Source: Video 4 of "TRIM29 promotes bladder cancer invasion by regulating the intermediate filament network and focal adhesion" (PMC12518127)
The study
The authors use human invasive bladder cancer cell lines, with TRIM29 present or knocked out by CRISPR-Cas9, to ask what TRIM29 does in cell migration and invasion and how it relates to keratin 14 (K14), an intermediate filament protein.

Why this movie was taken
It is one of four live movies (Videos 1-4) of wild-type and TRIM29-knockout UM-UC5 and UM-UC14 cells. This one shows TRIM29-knockout cells, probably UM-UC14 (the line is inferred from video order). Cells express mCherry-tagged K14 (red), the only channel shown. They were grown on collagen-coated glass inside a culture insert; removing it leaves open space for cells to move into (modified scratch assay). Single panel, confocal, 63x oil objective. The printed clock runs from 0000 to 23:44, most likely hours:minutes, so about 15 min per frame; the methods instead state 3-min intervals. Scale bar 50 µm.

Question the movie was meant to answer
In cells without TRIM29, how is K14 arranged, what shape do the cells take, and how do they move over time?

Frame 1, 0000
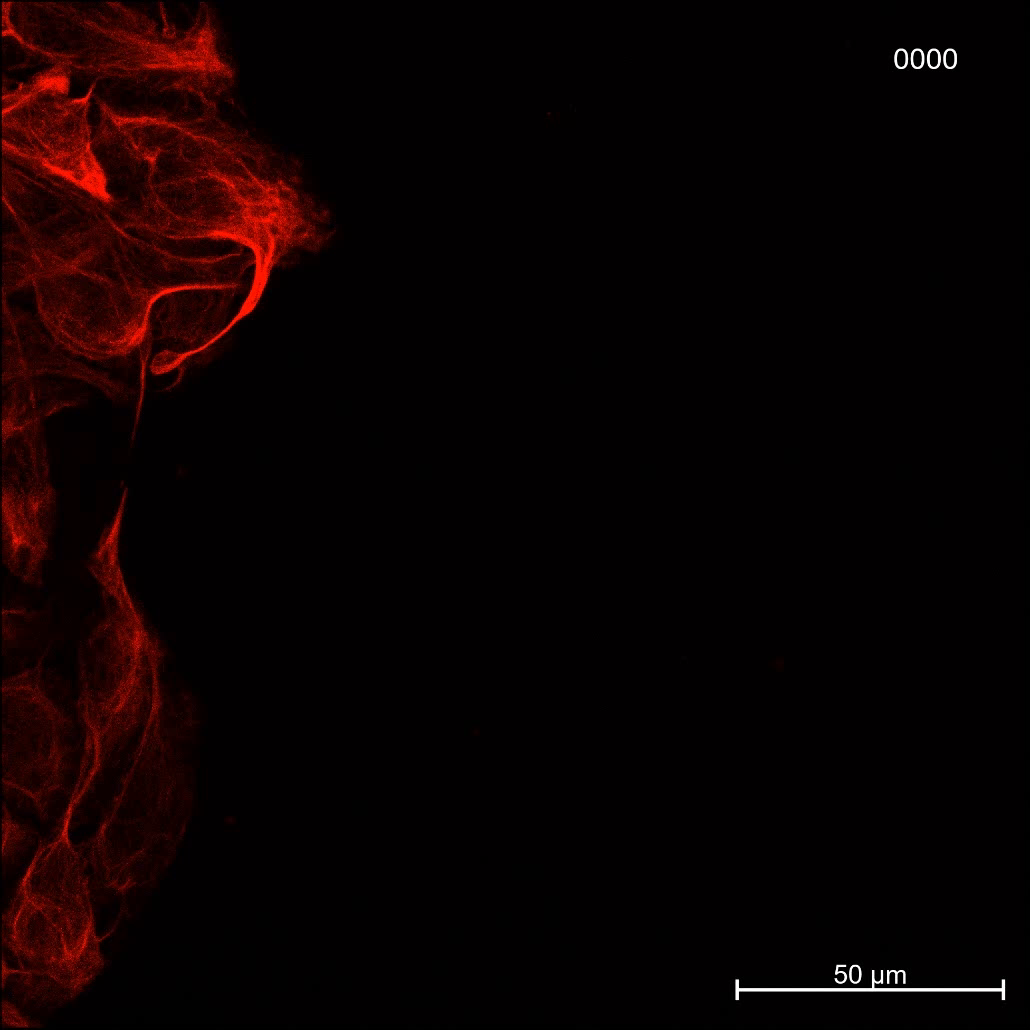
These bladder cancer cells form the edge of a sheet that has just been given open collagen to move into, and the experiment asks how they organize K14 and migrate without TRIM29. K14 pairs with a type II keratin, usually K5, to build rope-like filaments. In other epithelia these filaments cage the nucleus, resist stretch and connect to neighbours at desmosomes and to the matrix at hemidesmosomes, while actin and myosin supply most of the force for crawling. The keratin network therefore has to be remodelled as a cell spreads and polarizes. Because only mCherry-K14 is visible, thin actin-rich protrusions could extend beyond the apparent cell borders.

At the start, the knockout cells already hold an extensive filamentous K14 network, fine around dim, probably nuclear ovals and gathered elsewhere into thick cables. One front cell has a dense mesh toward the gap that feeds a heavy bundle curving along its free margin, which suggests tension there. Below it, tapered K14 processes from two cell groups point at each other across a break in the sheet, probably a stretched contact or retracting tail. The lower cells lie elongated along the margin, so the front is uneven, and K14 level varies between cells. A single frame cannot show whether any of them are advancing.

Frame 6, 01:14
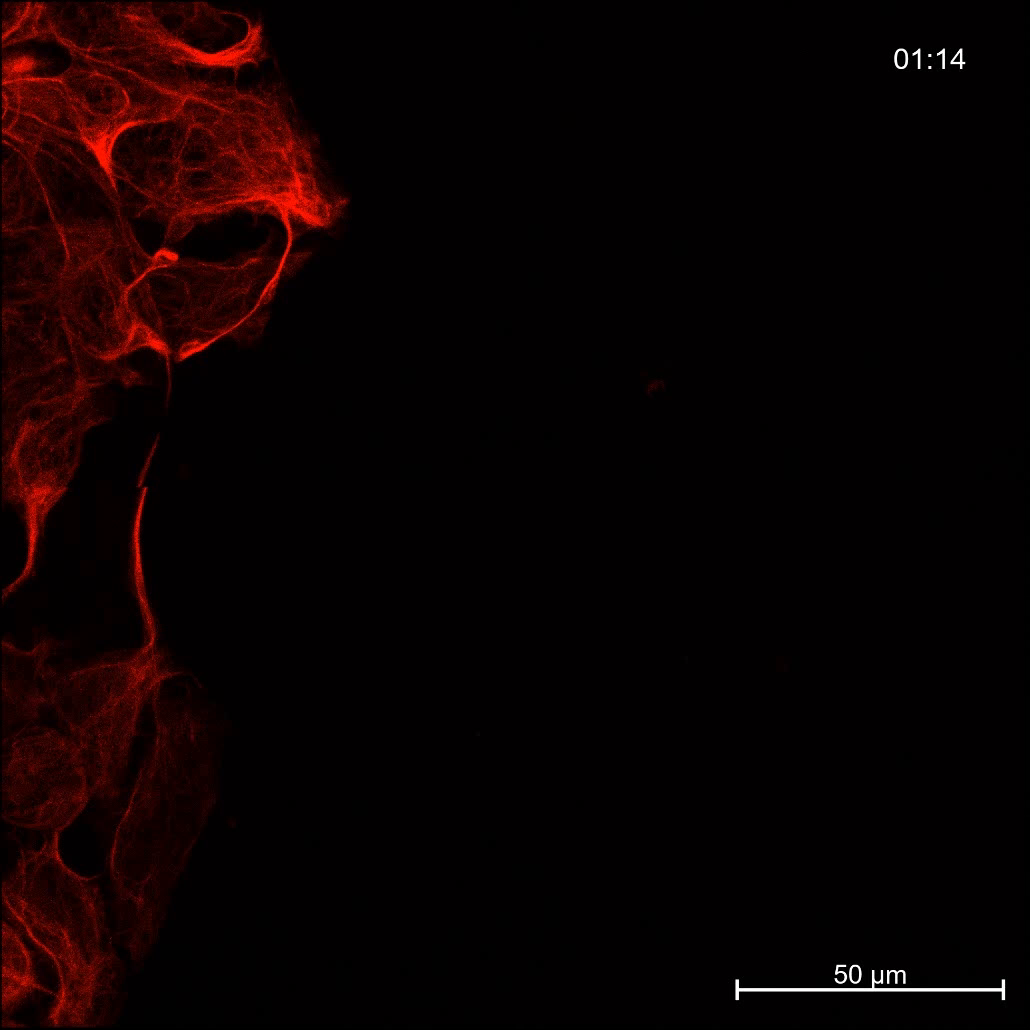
The knockout cells edge into the gap while pulling apart from one another, and their K14 network bears and releases tension as they do. The opening image is repeated at 14 minutes, so the cells' first real change can be read only from 29 minutes. Over the full interval, the front cell's tip advances only about 3 µm and the lower margin about 5 µm.

Behind the tip, a K14 bundle between two cells goes wavy by 29 minutes, then shortens into a curled stump by 44 as a K14-free space opens beside it. This looks like recoil after a contact or anchor failed, though K14-poor cytoplasm could still span the space. The marginal bundle survives as a thinner strap bridging the opening.

The upper and lower groups also separate inland, where one cell is drawn into a tail. The K14 strand between them lengthens and now nearly spans the break, which favours a stretched contact over a retracting tail; the jog in it is probably an image-stitching seam. Actomyosin probably supplies the pull, unseen here.

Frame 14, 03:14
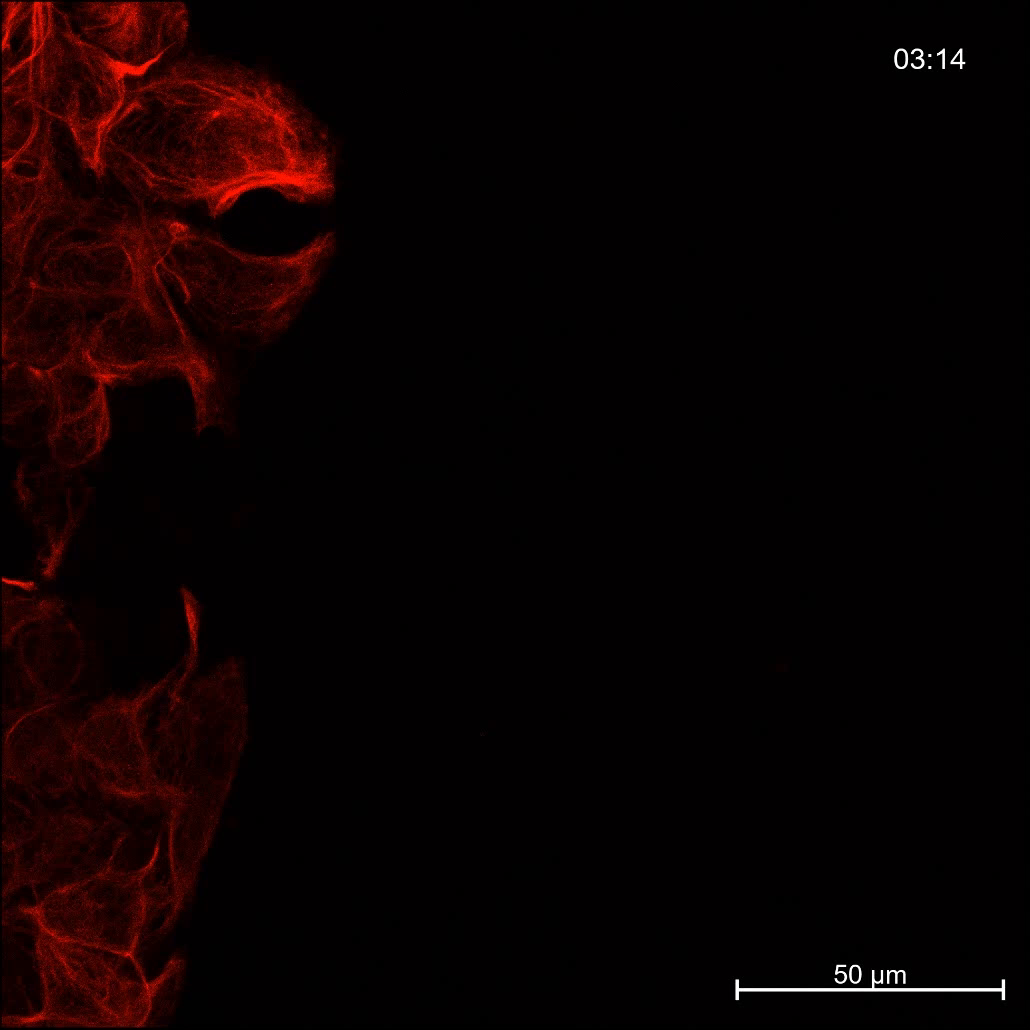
The knockout cells now lose the K14-rich links that still joined them, and released bundles are reabsorbed rather than left behind. The long strand between the two groups persists at 01:29 but has parted by 01:44. Its lower stump shortens about 15 µm by 02:14, then only about half as much over the next hour, ending in a club, which fits elastic recoil followed by slower actomyosin retraction. The inland tailed cell rounds up by 01:59, suggesting its tether also failed.

The front cell's strap stays taut until 01:59, kinks by 02:14, then detaches at its lower end. By 03:14 it has been drawn into a thick arc on the cell's own side of the widened opening, so it was probably this cell's trailing process lying over its neighbour.

Advance remains small: the front cell rounds without gaining ground, while its neighbour and the lower group's margin gain roughly 5 µm. The upper group pushes a short K14-containing process into the break. Farther inland, a dim tapered cell reaches across it, its tip near the lower group by 03:14, so the break is already being re-bridged.

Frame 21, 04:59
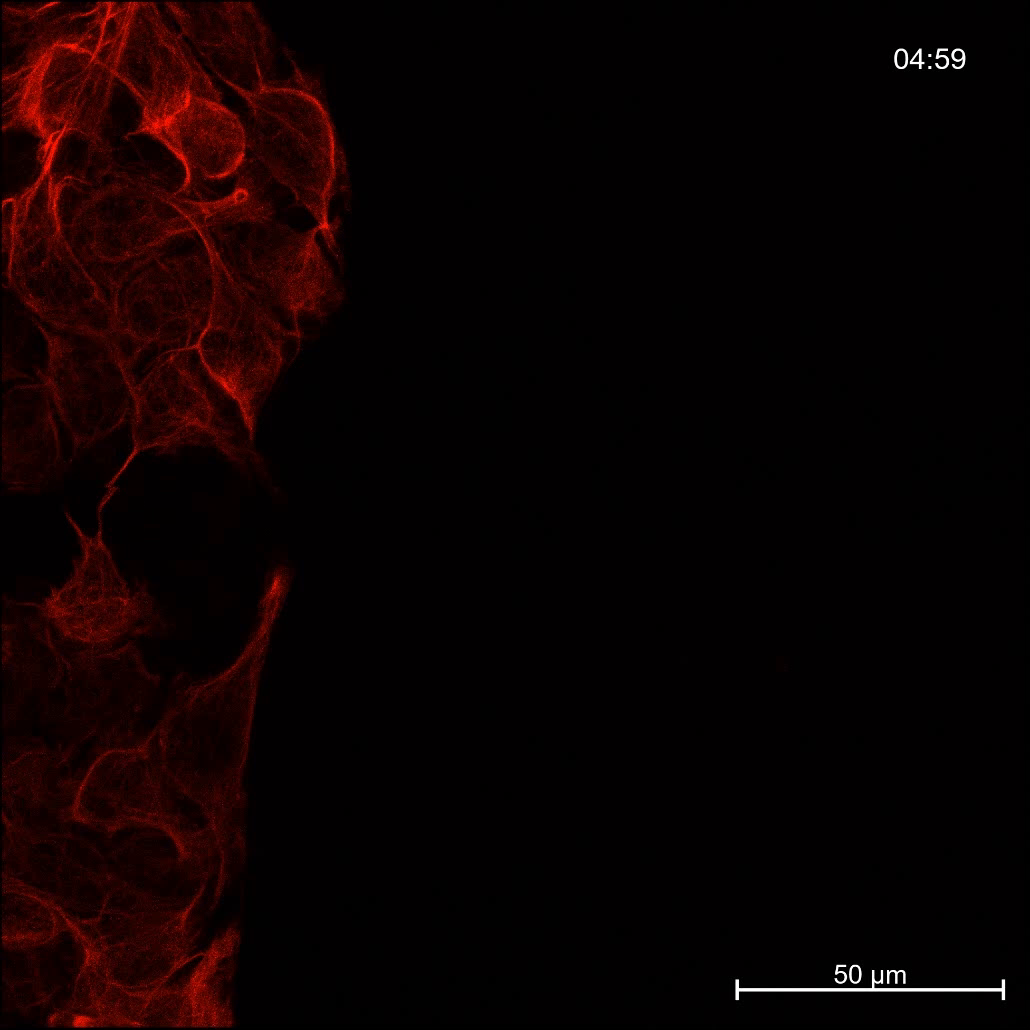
The knockout cells now change places at the front: individual cells move substantially while the sheet gains little. The former front cell holds its place until 03:29, then by 03:44 has snapped back about 15 µm, its K14 compacted into a dense cap at the old tip. That speed suggests lost collagen adhesion and contractile recoil; it stays round to 04:59, so entry into mitosis is possible, but no division is visible. A cell from above fills the vacated front by about 04:29, builds a K14 arc along its free edge and meets the lower neighbour, nearly sealing the opening. The net advance here is only 2-3 µm.

In the break, the dim inland cell crosses: its body follows its tip and reaches the lower group by 04:59, trailing a thin K14 tether to the upper one. The lower group's club-ended stump becomes the tip of a tapered process as a marginal cell spreads up beside it, and this tip swings about 18 µm outward. The lowest cells advance roughly 10 µm. K14 networks are thus reshaped within minutes without TRIM29.

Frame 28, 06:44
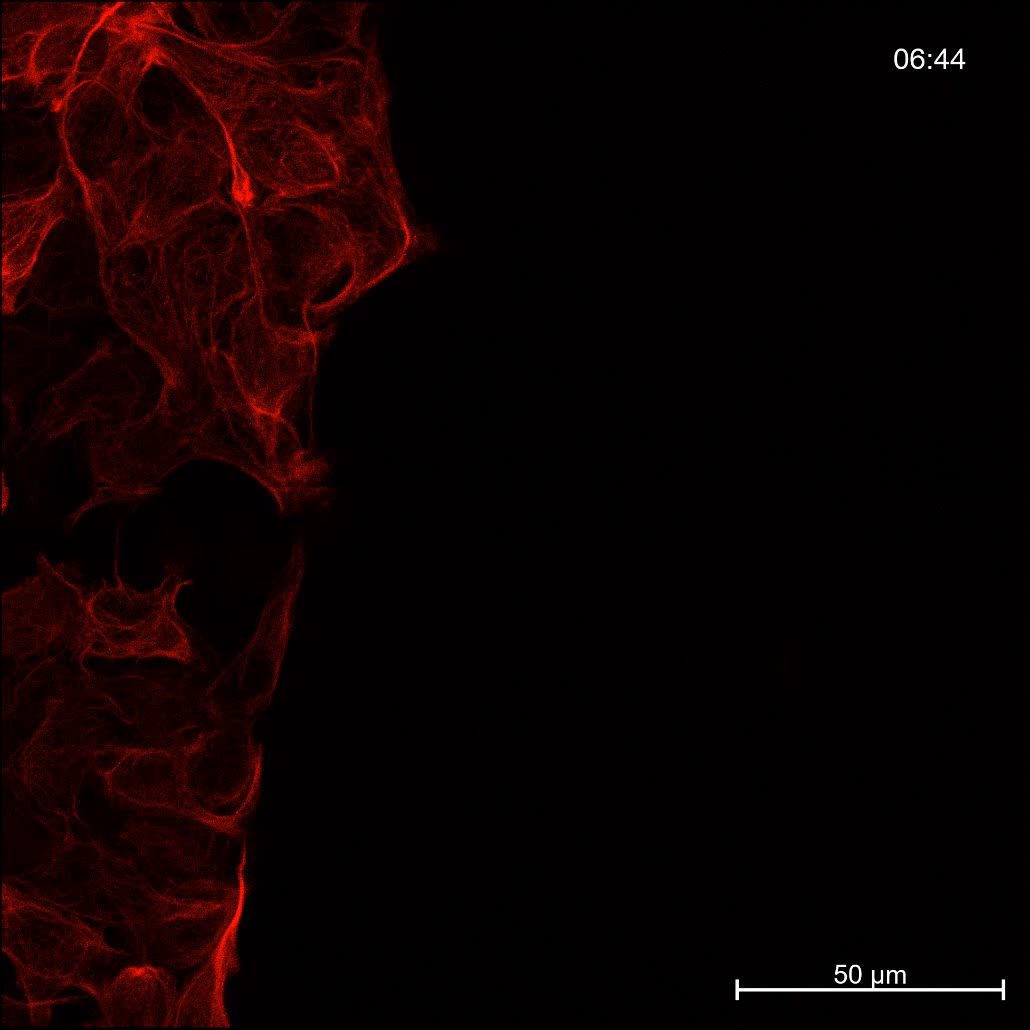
The knockout cells' upper front now gains ground: it moves only about 3 µm by 05:59, then roughly 10 µm between 06:14 and 06:44. Its K14 arc is drawn into a pointed corner, with a weaker K14 fringe beyond it. This suggests new adhesion and local traction, probably actin-driven. The rounded former front cell shifts outward, then flattens by 06:44, with a K14 mesh around a single nuclear oval. Respreading without visible daughters weakens the mitosis idea and favours temporary detachment. Beside it, a cable straightens and thickens into a bright knot, probably a loaded contact or retracting tail.

The lower group's long process collapses by 05:14, its tip recoiling about 25 µm into a round cell. By 05:44 two adjoining outlines lie there, so it divided or uncovered a neighbour. From 05:59 the outer one extends a new process along the same line toward a K14-rich foot descending from the upper group. Deeper in the lower group, another cell is a 17 µm disc with a dense K14 crescent at 05:59, and two K14 bodies replace it by 06:29. This is probably a division, though no DNA marker confirms it. The tether across the break thins to faint remnants.

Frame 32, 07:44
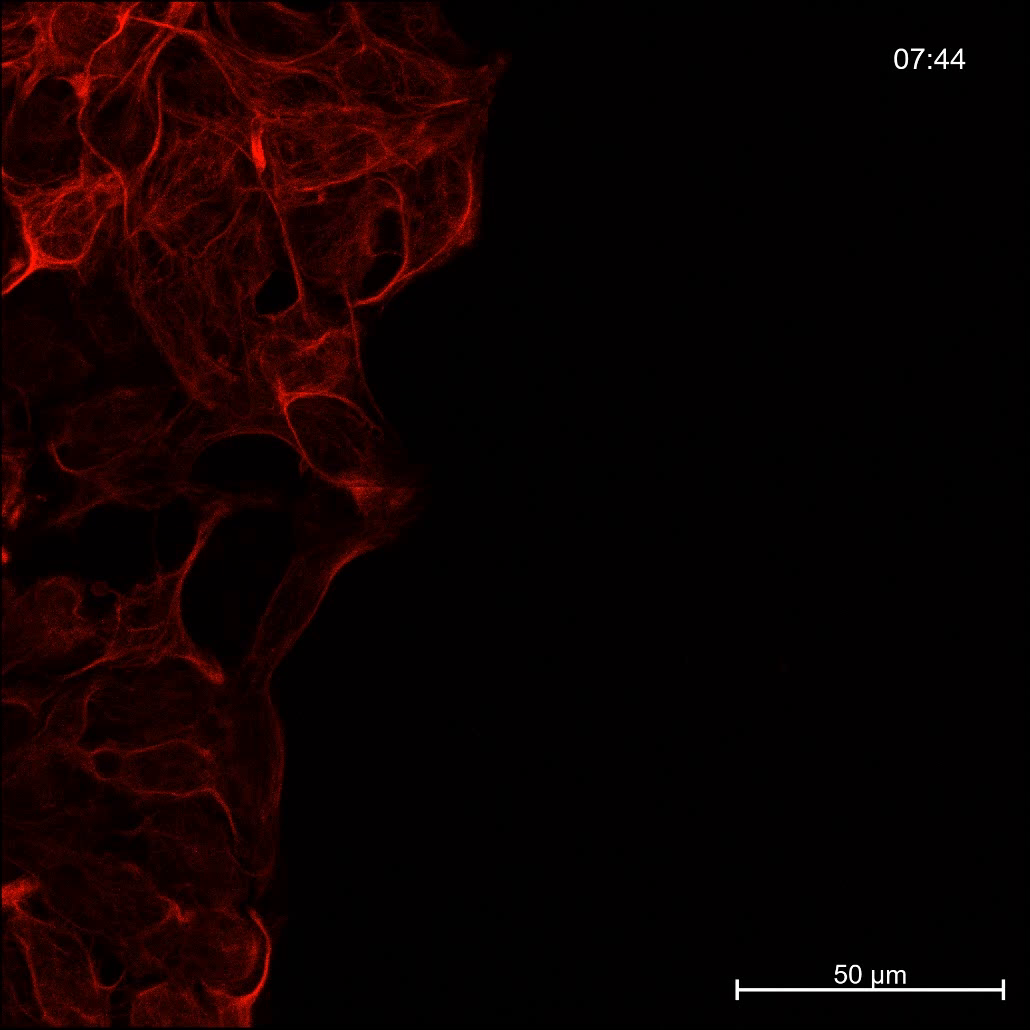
The knockout cells now advance as a front and re-bridge the break, their fastest gain so far. The upper margin moves about 13 µm at its K14 arc. Above it, a new corner gains roughly 20 µm, much of it after 07:14, with K14 fibres drawn out toward its tip. Probably actin-driven protrusion leads and keratin follows along the lines of tension.

The upper group's foot and the lower group's process lean outward together and meet by about 07:14-07:29, then stay joined, enclosing a K14-free space behind them. Inland, the crossing cell raises a new K14 process toward the upper group. K14 cables now frame a nucleus-sized oval behind the foot, so a cell body has probably moved in behind it.

The bright knot narrows while the cable below it lengthens and an opening appears beside that cable, which favours a loaded contact over a retracting tail. The lower margin gains only 4-6 µm, so advance remains uneven.

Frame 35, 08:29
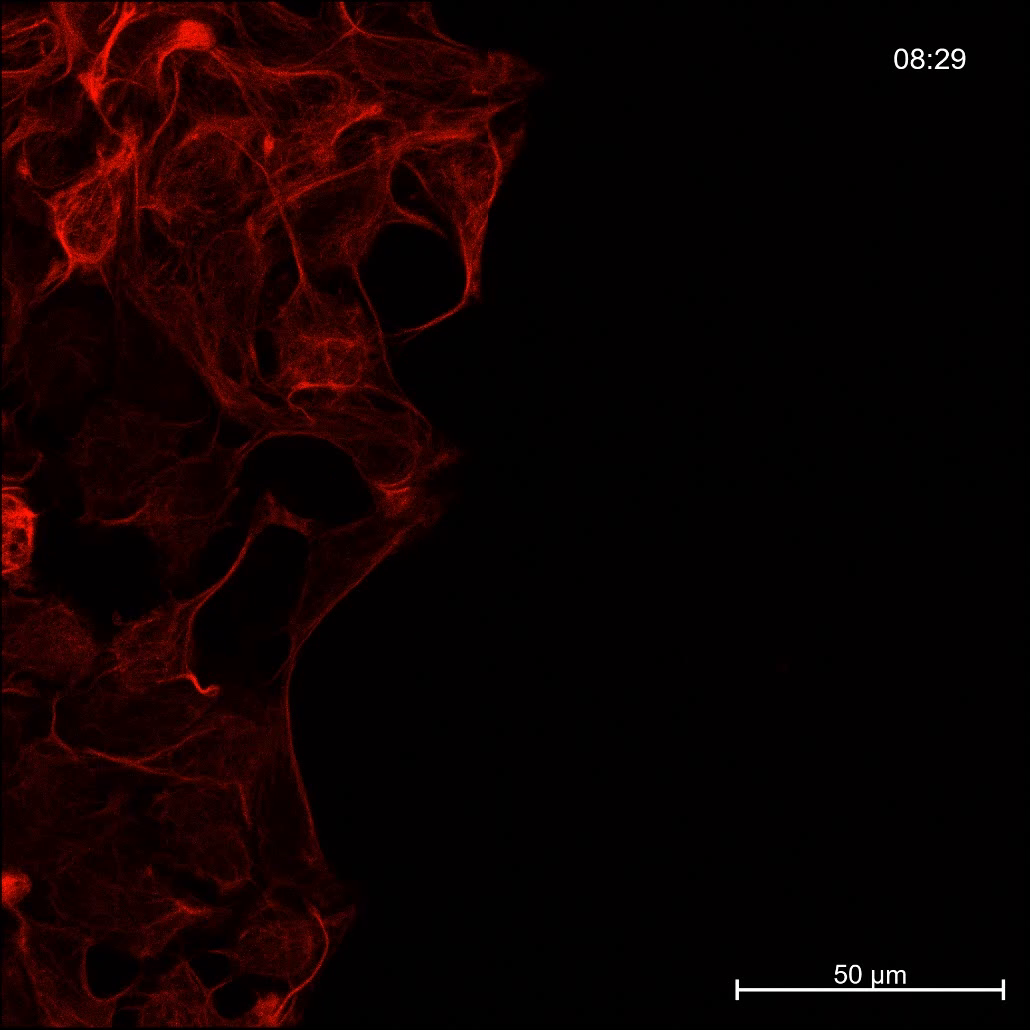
The knockout cells' front now advances at several corners, and the cells behind do not keep pace, so K14-free spaces widen among them. In the lower group, the cell bearing a K14 arc finally moves: its arc shifts about 11 µm, most of it by 07:59, and a weak K14 fringe then spreads beyond it while small openings appear behind. The upper corner gains roughly 7 µm and the foot about 8 µm.

Behind the upper arc, a slit opens steadily into a space nearly 20 µm wide. The arc now hangs as a strand toward the lower neighbour, probably carrying tension as the cell shifts its K14 mesh outward.

The bridge across the break holds and straightens. By 08:14 the cable framing the oval behind the foot has let go inland and curled into a hook, as the oval moves outward. This suggests local release of tension without failure of the bridge. The crossing cell's process meanwhile extends outward and by 08:29 appears to touch the bridge, subdividing the break.

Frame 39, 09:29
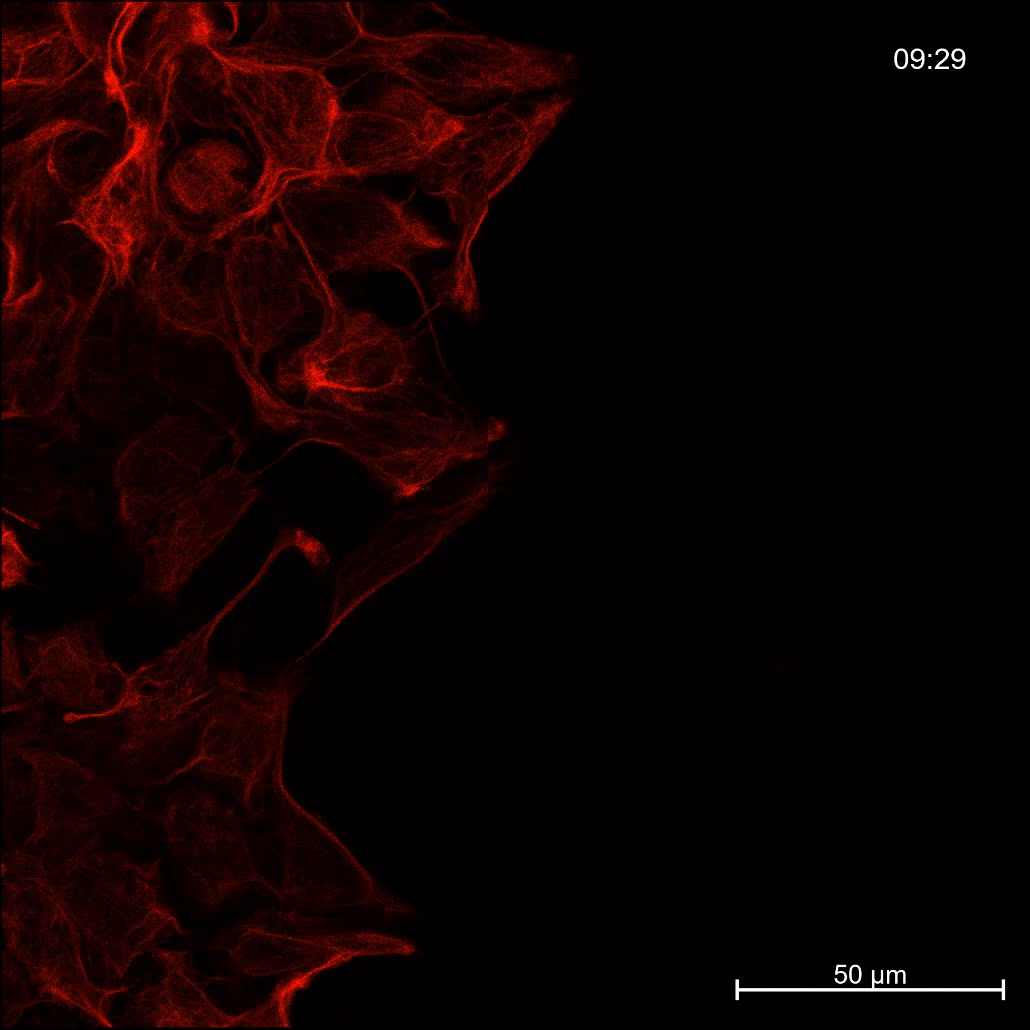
The knockout cells keep advancing through pointed corners, while the contacts behind them fail and one inland cell rounds up. The two lowest front cells gain the most, roughly 10-16 µm. The lowest swaps its K14 arc for a spike drawn along its direction of travel by 09:14, so K14 follows the cell's change of shape. The upper corners and the foot gain about 6-10 µm.

The strand from the upper arc still spans the opening at 08:59 but has broken at the arc by 09:14, leaving a tapered stump and a short K14 remnant on the neighbour. The bridge now weakens: a K14-poor slit separates foot and process, and the process thins to a thread at the lower group, so it may be a cell pulling free. The crossing cell's process stands clear by about 08:59, so its contact was brief at most.

Inland, between 08:59 and 09:29, one cell contracts to a 15 µm disc of more diffuse K14 inside a K14-poor ring, framed by neighbouring cables. This could be mitotic rounding, extrusion or engulfment; without a DNA marker, the frames cannot distinguish them.

